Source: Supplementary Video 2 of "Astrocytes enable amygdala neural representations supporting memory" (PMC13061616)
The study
The authors record and manipulate calcium activity in astrocytes of the basolateral amygdala (BLA) of mice, and record nearby neurons, while the animals learn, recall and extinguish a fear of a sound.

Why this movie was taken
It is an example of the two-photon imaging used to look at individual astrocytic calcium events. One head-fixed Glt1-G-CaMP7 mouse, awake and able to walk on a disc, was imaged through a GRIN lens implanted in the BLA. G-CaMP7 is the calcium indicator in astrocytes (brighter when calcium rises); the display is false colour, apparently dark blue for low and green to yellow for high signal. One panel, with the test phase printed at top left: the first frame reads Pre-Con (sound alone, before conditioning) and the last F-Ret (fear retrieval, sound alone after conditioning); F-Con (sound paired with footshock) is named in the caption. Acquired at 500 ms per frame, 512 × 512 pixels; playback speed, stimulus times and scale are not given.

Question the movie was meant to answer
Do astrocytic calcium events in the BLA differ between test phases, and if so in number, brightness or location?

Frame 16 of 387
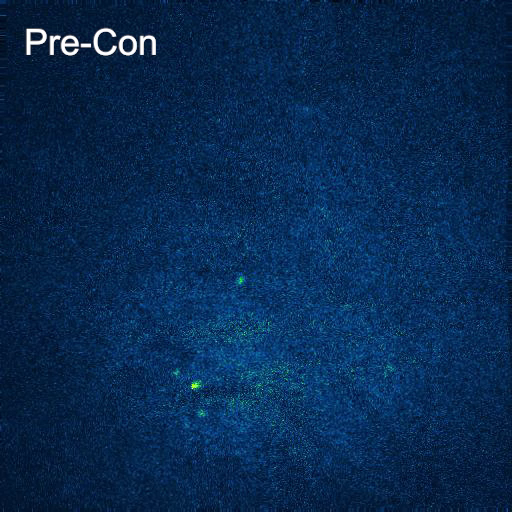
The basolateral amygdala is where sound and footshock inputs converge and where synapses change as a tone comes to predict danger. Astrocytes tile this tissue, and their fine processes wrap synapses and clear glutamate through transporters such as GLT1, whose promoter drives G-CaMP7 here. From other work, astrocytes are known to respond to glutamate, noradrenaline and other transmitters with calcium rises lasting seconds, through release from internal stores in the soma and major branches and through more local sources in fine processes. Frames of 500 ms are fast enough to follow most of these. The experiment asks whether such events change once a neutral sound has become a threat.

In Pre-Con the sound has no learned meaning, and most astrocytes in view appear to be at low calcium: G-CaMP7 is dim across most of the field. Broad, faint patches of raised signal probably come from overlapping fine processes, though uneven indicator expression or illumination through the GRIN lens could look the same. A few compact spots stand out, one clearly the brightest. They could be local calcium events in a soma or branch, but a single frame cannot separate these from constantly bright cells or autofluorescent deposits; only spots that rise and fall will count as events.

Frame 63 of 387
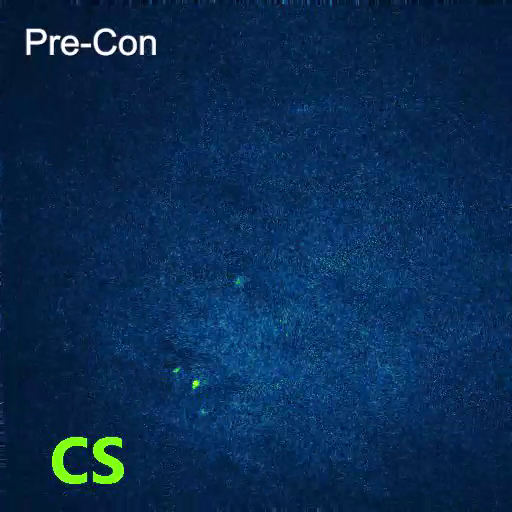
The sound (CS) is now playing to a mouse for which it predicts nothing, and for its first 7 s or so the astrocytes in view show no calcium response (if each movie frame is one 500 ms acquisition). No new bright soma or branch stands out, and G-CaMP7 signal stays low across most of the field. Only in the latest few frames does the diffuse signal in the flank away from the compact spots edge up, by a few per cent; that is too small and too new to call an event, but it could be the start of a slow one. Auditory input probably reaches the BLA, but a neutral tone may release too little glutamate or noradrenaline to drive fast, large astrocyte calcium rises.

The brightest compact spot persists throughout, before and during the sound, so it is more likely a constantly bright cell or autofluorescent deposit than a calcium event. Its fainter neighbours also keep their places and only flicker, without a rise tied to the CS; small focus shifts in an awake mouse could cause that. This quiet state is the baseline for judging what follows.

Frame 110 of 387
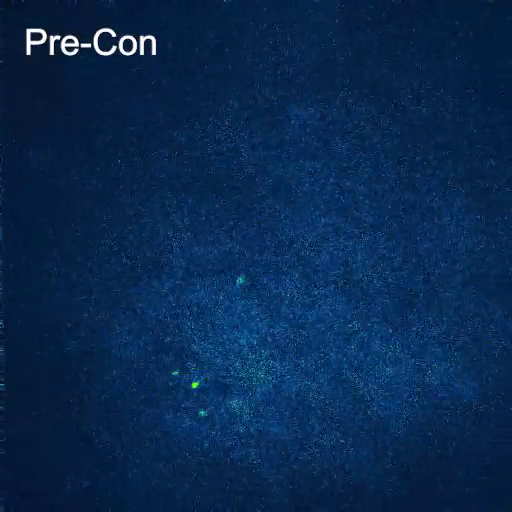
The astrocytes make a weak, slow calcium rise while the neutral sound plays, and it has largely faded before the sound stops. About 8 s after the CS begins, G-CaMP7 signal climbs in several separate areas: the presumed processes beside the compact spots, by about a tenth, and two areas in the flank, by about a fifth to a quarter. It peaks some 10 to 15 s into the tone and mostly subsides over the next 10 s. One small flank area stays slightly raised after the CS ends, so it may be a separate, longer local event.

The compact spots neither move nor brighten with this, which makes a focus shift an unlikely cause and supports reading them as constantly bright structures. The cause is less clear. A tone with no learned meaning can still be new, and mild arousal or a bout of walking could release some noradrenaline; in mouse visual cortex, astrocyte calcium follows noradrenaline by several seconds (PMC10089924). Ordinary spontaneous activity that happened to fall within the tone would look the same. With one presentation and a slow start, the rise cannot be tied to the CS, but the astrocytes are not silent before learning.

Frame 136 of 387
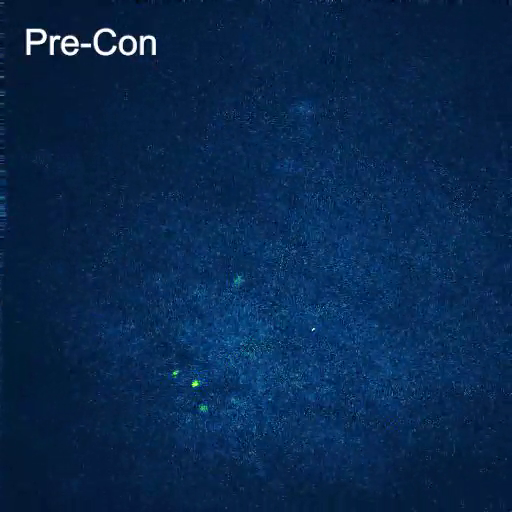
Well after the neutral sound, the astrocytes are back at or slightly below their starting level, so the weak rise seen during the tone has ended and no second, slower one follows. G-CaMP7 signal stays low over most of the tissue, and the small flank area that outlasted the tone fades toward the noise. The return to baseline matters: it marks the earlier rise as a transient rather than a drift in focus or laser power. A faint patch far from the compact spots is slightly clearer now, but it has come and gone near the noise level and is not a convincing event.

The compact spots vary in brightness: the lower one nearly fades and then recovers, while the upper one brightens and then dims. With small shifts in position, this fits tissue movement through the focal plane better than calcium signalling, although local calcium changes remain possible.

One tiny, sharply bounded bright point is new, away from those spots. It could be the start of a very local calcium event in a process, but also a detector artefact or display mark; appearing only in the latest frame, it cannot yet be counted.

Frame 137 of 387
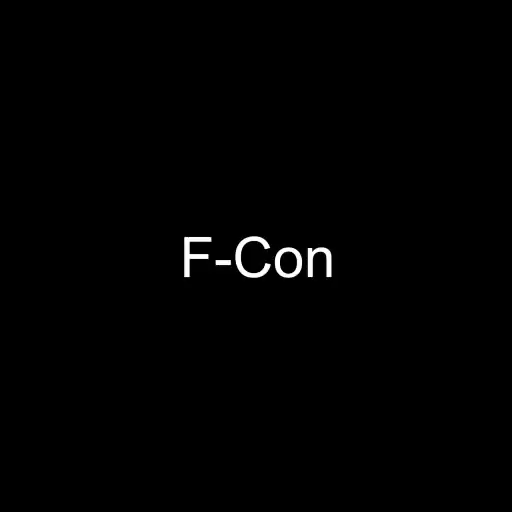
The experiment now moves to fear conditioning, in which the mouse hears the sound paired with a footshock. The title card shows no tissue, so the loss of G-CaMP7 signal says nothing about astrocyte calcium, and the unseen gap before the next recording may be long. Pre-Con therefore ends with one weak, slow calcium rise that fell within the neutral sound but began too late to be tied to it, and the tiny bright point in its last frame remains uncounted because it cannot be followed.

From other work, an aversive shock strongly excites BLA neurons and releases noradrenaline, which drives large, often synchronous astrocyte calcium rises through α1-adrenergic receptors and internal stores. If that happens here, many astrocytes should brighten together after the shock and stay bright for seconds. A response during the sound, before the shock, would instead point to the sound itself or to learning already under way. Shock-evoked movement could imitate a rise by shifting the focal plane.

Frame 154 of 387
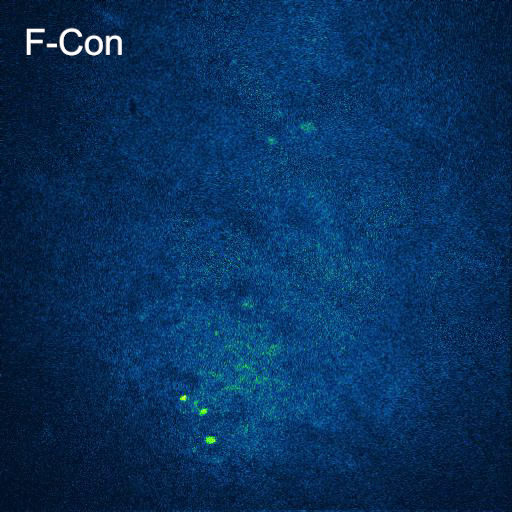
The conditioning recording has begun, and the astrocytes appear to be in a resting state: no sound or shock mark is shown, so there is nothing yet to attribute to learning. G-CaMP7 signal is low across most of the tissue, without the field-wide brightening expected if a shock had released noradrenaline.

Signal is raised most clearly in a patch of short, irregular strands beside the compact spots, which could be the branches and fine processes of one or a few astrocytes. That would fit spontaneous local calcium activity, but also richer indicator expression or a slightly different focal plane after the break between recordings. With a single tissue frame from this phase, it cannot be counted as an event until it rises or falls.

Compact spots are again present in this phase, which fits the reading that they are constantly bright structures. This patch and the dim surrounding tissue are the local baseline for judging responses to the sound and shock.

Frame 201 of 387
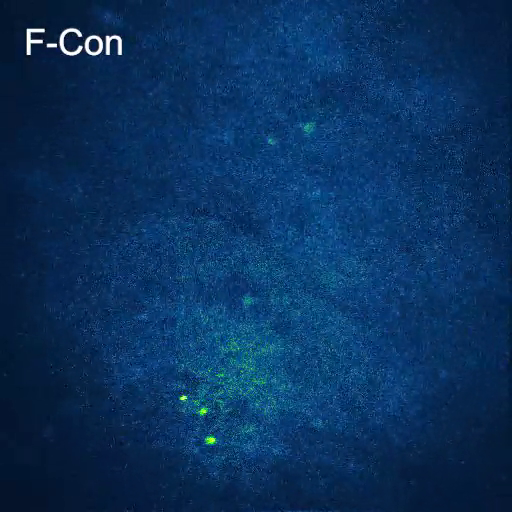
The astrocytes stay near their resting calcium level as conditioning begins. No sound or shock mark is visible yet, and G-CaMP7 signal does not rise together across the tissue as a strong noradrenaline release would predict. If the marks are complete, this stretch of some 24 s extends the baseline; if the tone has begun unmarked, it has so far drawn no visible response, not even one like the weak rise in Pre-Con.

The patch of presumed processes beside the compact spots persists. Its grain shifts, and it weakens slightly before recovering, but without a clear onset or decay. A calcium event lasting seconds should rise and fall, so this steadiness favours richer indicator expression, a favourable focal plane or a lastingly higher local baseline, perhaps with small fluctuations in fine processes on top. A fainter patch farther away brightens only briefly, near the noise.

One tiny, sharp bright point appears far from the compact spots and is soon gone. It might be a very brief, local calcium event in a process, but detector noise could look the same, and it has no visible stimulus to be tied to.

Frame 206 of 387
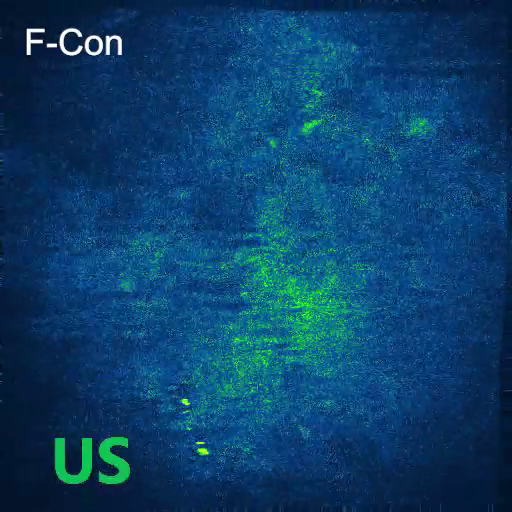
The footshock (US) has arrived, and after a short delay many astrocytes appear to raise their calcium together. While the shock is on, the tissue first jolts: the compact spots shift and split into streaks, and G-CaMP7 signal is little changed, briefly weaker in the patch of presumed processes. Only in the latest frame does signal rise steeply in a broad band through the tissue, with smaller separate areas on either side. No sound mark came before the shock although the two are meant to be paired, so it cannot be told whether the preceding quiet stretch was silent or held an unmarked tone.

Movement could bring brighter tissue into focus, but the earlier jolts caused no such rise, and some compact spots remain in view without matching it. A calcium rise is therefore more likely, though it must last to be convincing. The lag, about 1.5 s if each movie frame is one acquired frame, fits noradrenaline acting through α1 receptors and internal stores, as known elsewhere; glutamate from shock-excited neurons could contribute. The uneven pattern may reflect differences in response, expression or focus.

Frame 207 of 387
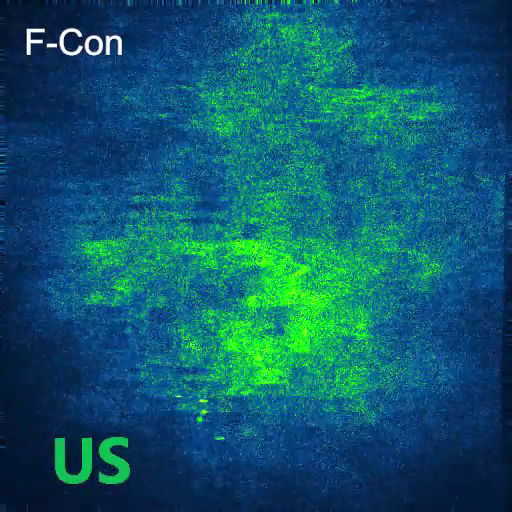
The astrocytes' calcium rise is growing and recruiting more tissue while the shock mark remains on. G-CaMP7 signal strengthens sharply in the central band within one frame, and the weaker areas on both sides and at the far end of the field brighten too. A second, larger step supports a real calcium response over a single jolt. The compact spots help: they are displaced and streaked but no brighter, so movement alone does not explain the gain. Still, the tissue is moving during the scan, so the abrupt straight edges of the bright area are not cell borders.

Separated regions rising almost together suggest a shared signal, probably noradrenaline, rather than slow spread from astrocyte to astrocyte through gap junctions. Small dark gaps within the brightest area might be neuronal cell bodies or vessels, around which astrocyte processes are packed, though movement could also create them. The signal has not yet peaked.

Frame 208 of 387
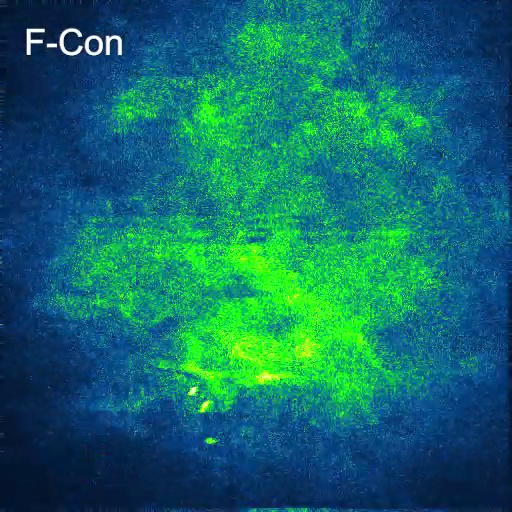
The astrocytes' calcium rise outlasts the shock: the US mark is gone, yet G-CaMP7 signal has climbed again and filled in across the tissue. The flanking areas and the far end of the field, already well on their way up one frame ago, are now close to the strength of the rest, and the central band has its first very bright peaks. With the tissue steadier, this third step upward makes a movement artefact much less likely. Continued rise after the stimulus fits store release through IP3, which keeps going once receptors are activated, although indicator kinetics add some lag.

The brightest peaks include a small arc and a few compact areas, possibly somata or thick branches, where store release is known to be strong. Two darker gaps stay roughly in place, so they are probably real structures such as neuronal somata or vessels.

The compact spots have regained sharp shapes and look brighter, so they no longer serve as an unchanged control; refocusing or added surrounding signal could explain this.

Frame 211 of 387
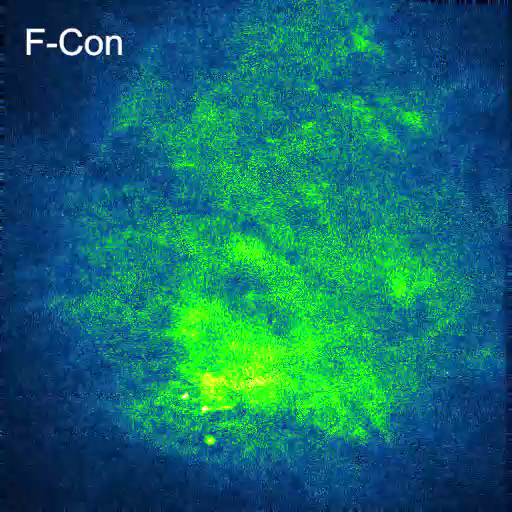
The astrocytes' shared calcium rise has passed its peak over much of the tissue, while a local group beside the compact spots stays high. G-CaMP7 signal climbs for about one more frame, then fades in the flanks and far end of the field. Next to the compact spots the brightest area instead forms after the shock mark has gone, holds, and only begins to soften in the latest frame, as weaker signal spreads past the spots. Having outlasted the jolt by several frames, this is now convincing as a calcium response, though small shifts in focus may still shape the pattern.

A near-synchronous start with uneven decay suggests a common trigger, after which each cell's store release and calcium clearance probably set the duration. As the diffuse signal, probably from fine processes, falls, a few separate patches stand out; they may be somata or major branches that recover more slowly. One rounded dark gap persists, favouring a real neuronal soma or vessel.

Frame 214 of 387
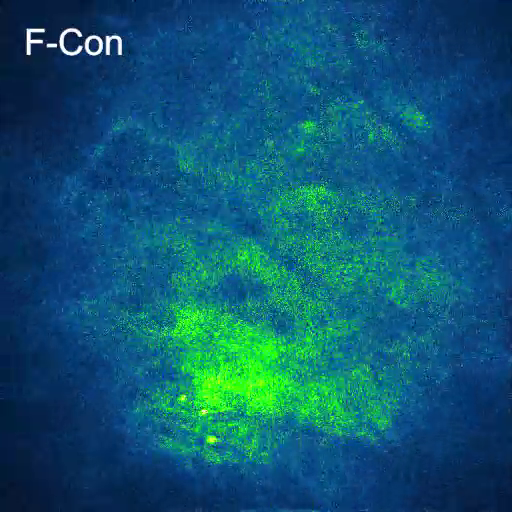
The astrocytes are now clearing their calcium, at a different pace in different places. Over three frames (about 1.5 s if each is one acquired frame), G-CaMP7 signal falls across the far end and flanks, while the group beside the compact spots loses its brightest core but stays well raised. Falling signal means removal now outpaces release, probably through SERCA pumping calcium back into stores and export across the plasma membrane; indicator unbinding adds delay. The slow group lies about where signal was already higher before the shock, so richer expression may make its response look longer.

The separate patches I suggested recover slowly mostly do not: the arc and the flank patch fade with their surroundings. Strands around the lowest compact spot instead brighten slightly, either from late recruitment of nearby processes or a small focus shift. Two dark gaps stay in place as the signal around them falls, supporting neuronal somata or vessels.

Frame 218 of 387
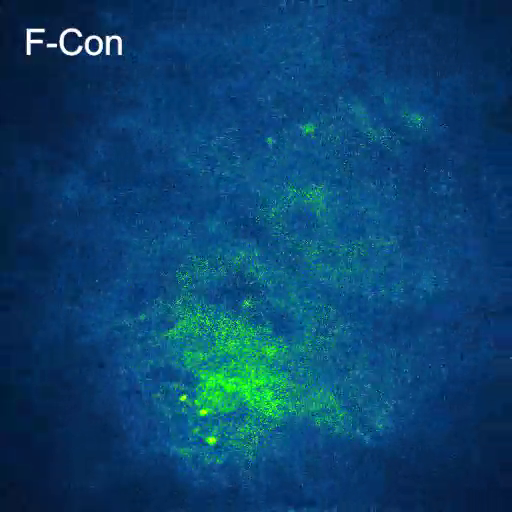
The astrocytes are returning toward rest, so the shock response is a transient of several seconds rather than a lasting shift in calcium. Over four frames (about 2 s if each is one acquired frame), the far end and flanks lose most of what remained of their G-CaMP7 rise; some 15 to 20% of it is left, as faint patches and a dim haze, so clearance there is well advanced but not finished. The group beside the compact spots also declines and its raised area shrinks, but it keeps more than half of its rise and remains the brightest. Because this residue lies where signal was already high before the shock, raw brightness exaggerates it; but the larger share of the rise remaining points to slower or later clearance as well, though the display's upper range is compressed.

The compact spots stay bright while the tissue around them dims, again suggesting constantly bright structures. The strands around the lowest spot fade too, so their late brightening was brief. A small point beside the larger dark gap stands out more now, perhaps a process unmasked as its surroundings dim, but it is too faint and intermittent to count as a new event.

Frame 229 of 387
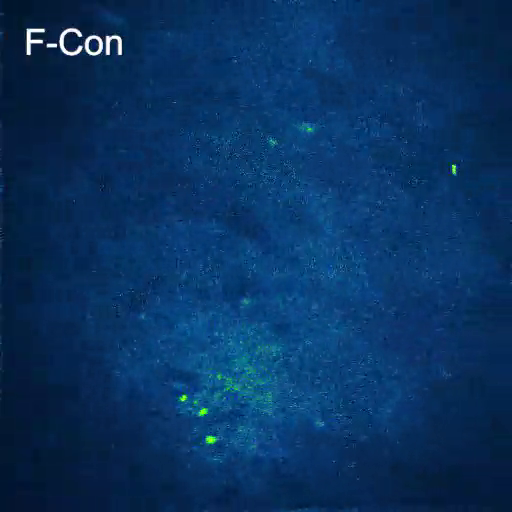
The astrocytes have cleared most of the shock-evoked calcium, completing a rise and fall of roughly 10 s if each movie frame is one acquired frame. The slow group beside the compact spots loses most of its raised G-CaMP7 signal in the first four or five frames, then declines more gently, with small fluctuations. Fast-then-slow decay is expected when pumps remove calcium in proportion to how much remains, though the false-colour scale can distort its shape. The last faint patches farther away, including the one by the rounded gap, also disappear.

The slow group keeps only a weak, grainy patch where signal was already raised before the shock. That supports slower recovery there during the transient, with richer expression or better focus probably explaining what is left. The compact spots stay bright throughout, so they do not follow the astrocyte response.

One sharp, isolated point appears only in the latest frame and is probably detector noise; a very brief local event cannot be excluded.

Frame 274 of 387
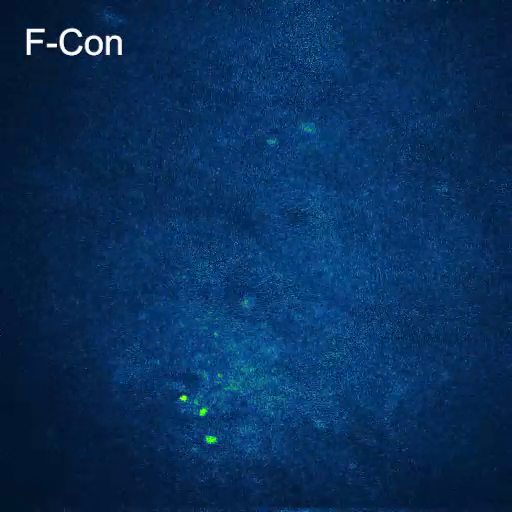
The astrocytes stay at rest after the shock response, with no second wave of calcium. Over about 22 s (if each movie frame is one acquired frame), G-CaMP7 signal shows no shared rise, and no sound or shock mark appears. This fits a single shock-driven burst of transmitter, with noradrenaline probably taken back up and calcium returned to stores, rather than continuing oscillations. Any lasting change that learning leaves in these cells, for example in receptors or gene expression, need not raise resting calcium and would be invisible here.

The slow group beside the compact spots loses its last small excess in the first few seconds, as the tail of clearance, then stays level, with swings of a few per cent that could be small process fluctuations or focus shifts. The field settles about 2% below its pre-shock brightness, too little to read as a calcium undershoot. The compact spots remain bright. The isolated sharp point did not last, supporting detector noise. The faint point beside the dark gap persists with only flicker, so it is more likely a stable structure than a fading part of the response.

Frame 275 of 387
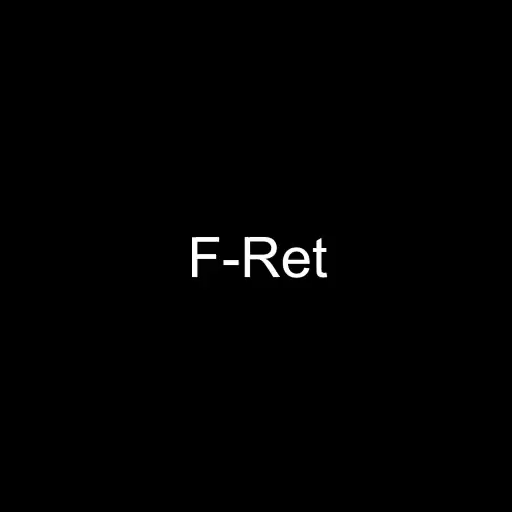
The experiment now moves to fear retrieval, in which the mouse hears the conditioned sound without the shock. The title card shows no tissue, so the lost G-CaMP7 signal is not a calcium change. Conditioning therefore ends with the astrocytes near rest, after one shared calcium rise that followed the shock. The gap before retrieval is unseen and its length is not given; memory consolidation could take place during it.

From other work, fear learning strengthens auditory inputs to the amygdala, so the tone alone can excite BLA neurons and raise arousal. If these signals reach the astrocytes, calcium should now rise sooner after the sound begins, or more strongly, than the weak, late rise in Pre-Con. A broad, lagging rise would suggest a noradrenaline-like signal, as probably after the shock; scattered local rises would suggest local synaptic activity. With no shock, jolts should be smaller, though startle or walking could still shift focus, and a different focal plane would complicate comparing brightness.

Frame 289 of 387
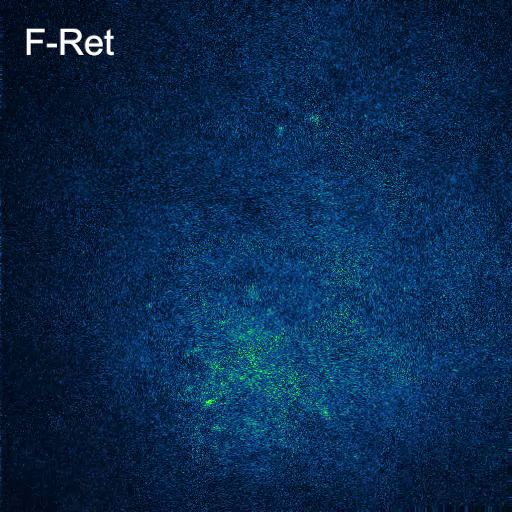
The retrieval recording has begun, but the conditioned sound is not yet marked as playing, so whatever the astrocytes are doing now cannot be credited to the recalled memory. Most of the tissue is at low G-CaMP7 signal, with no field-wide rise like the one after the shock.

One broad, grainy patch is clearly raised, with compact spots at its edges and fainter patches to one side. The arrangement of these spots matches that in the earlier phases apart from a small shift, so this is the same field, and the patch is the slow group of astrocyte processes and branches from conditioning. Ongoing spontaneous calcium activity, or arousal from being back in the apparatus, could raise it. So could richer indicator expression, a different focal plane or changed imaging settings; the compact spots are much dimmer than in conditioning, so at least one of these has changed, and the patch does not show that learning raised resting calcium.

With only one tissue frame from this phase, the patch is not yet an event. It matters as the baseline: a response to the tone must rise above it and then fall.

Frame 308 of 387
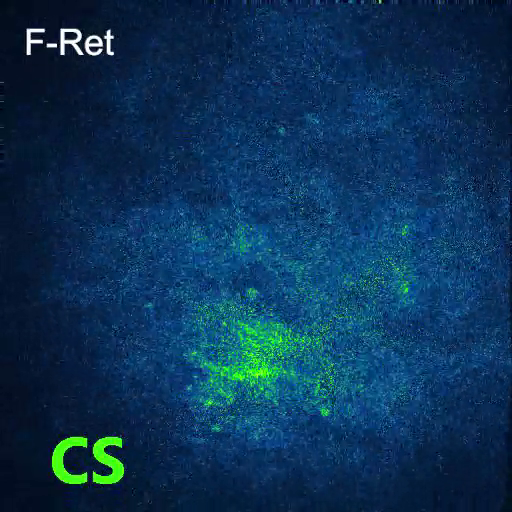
The astrocytes now raise their calcium soon after the conditioned sound begins, sooner and more strongly than for the same sound before conditioning. Before the CS, the patch of presumed processes only flickers, and it is no brighter when the mark is first seen. About 1.5 to 2 s later G-CaMP7 signal starts to climb, not only there but weakly over most of the field: about 20% across much of the tissue, 30 to 40% in a flank area and about 50% in the patch, with a further area brightening beyond a rounded dark gap, probably a neuronal soma or vessel. The slow Pre-Con rise was around 5% over much of the tissue and began some 8 s into the tone. Compact spots keep their places without a matching gain, so refocusing is unlikely.

This fits a tone that has gained meaning. The short lag and near-simultaneous start in separate areas favour a shared signal, probably noradrenaline released by learned threat, while the strong local peak could reflect local glutamate or richer expression. Neurons could contribute too: a published GLT-1-promoter G-CaMP7 line also labels some cortical neurons (PMC4804173). The rise is far weaker than after the shock. One trial cannot separate memory from sensitisation or startle, and the rise must still prove transient.

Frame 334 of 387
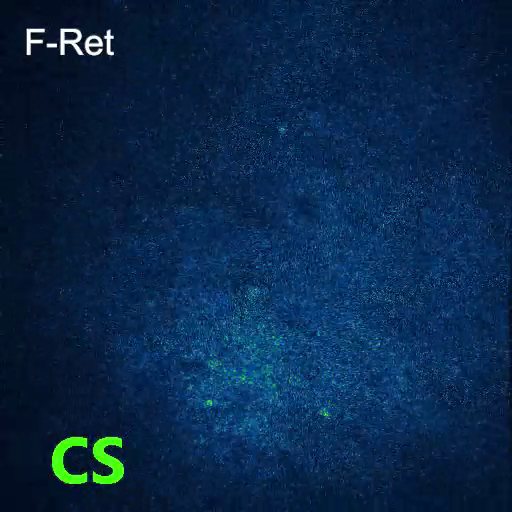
The astrocytes clear their calcium while the conditioned sound is still playing, so the rise was a transient, as the last note required. The weaker areas to one side and beyond the dark gap begin to dim first and lose half their rise within a few frames; the main patch takes slightly longer to halve. Both have returned to their pre-tone G-CaMP7 level about 10 s after the rise began (if each movie frame is one acquired frame), then sink slightly below it. The compact spots stay in place but dim by a similar tenth, so this last small loss is more likely bleaching or a slight focus change than calcium falling below rest. The dark gap loses contrast as its surroundings fade, as expected of a soma or vessel outlined by active processes.

Falling calcium under a continuing tone suggests that the cells respond to its onset rather than its duration. Noradrenaline release may be brief, or receptors may desensitise and stores run down; these frames cannot tell which. Extinction cannot be inferred from one presentation. Slower decay of the main patch resembles that after the shock, but the difference between areas is smaller here.

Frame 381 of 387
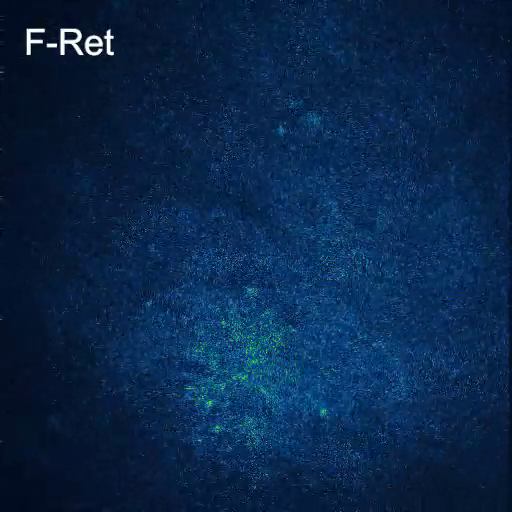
The astrocytes stay at rest for the remainder of the tone and after it ends, with no second shared calcium rise. Over about 23 s (if each movie frame is one acquired frame), overall G-CaMP7 signal holds level, slightly below where it was before the sound and the same under the CS as after it. The main patch of presumed processes strengthens and weakens by a few per cent several times without approaching its earlier peak. Small spots at its edges also come and go, so focus shifts probably contribute, alongside possible local calcium fluctuations in fine processes.

The absence of renewed activity supports a response to the tone's onset. It also gives no sign that the cells respond when the tone stops or the expected shock fails to arrive.

Across phases, this field shows a weak, slow rise during the neutral sound, a very large field-wide rise after the shock, and a prompt rise of intermediate size to the conditioned sound, weak over most of the tissue and strong in one patch. That fits learned recruitment of astrocytes, but one example per phase cannot exclude sensitisation or establish differences in event number, brightness or location.

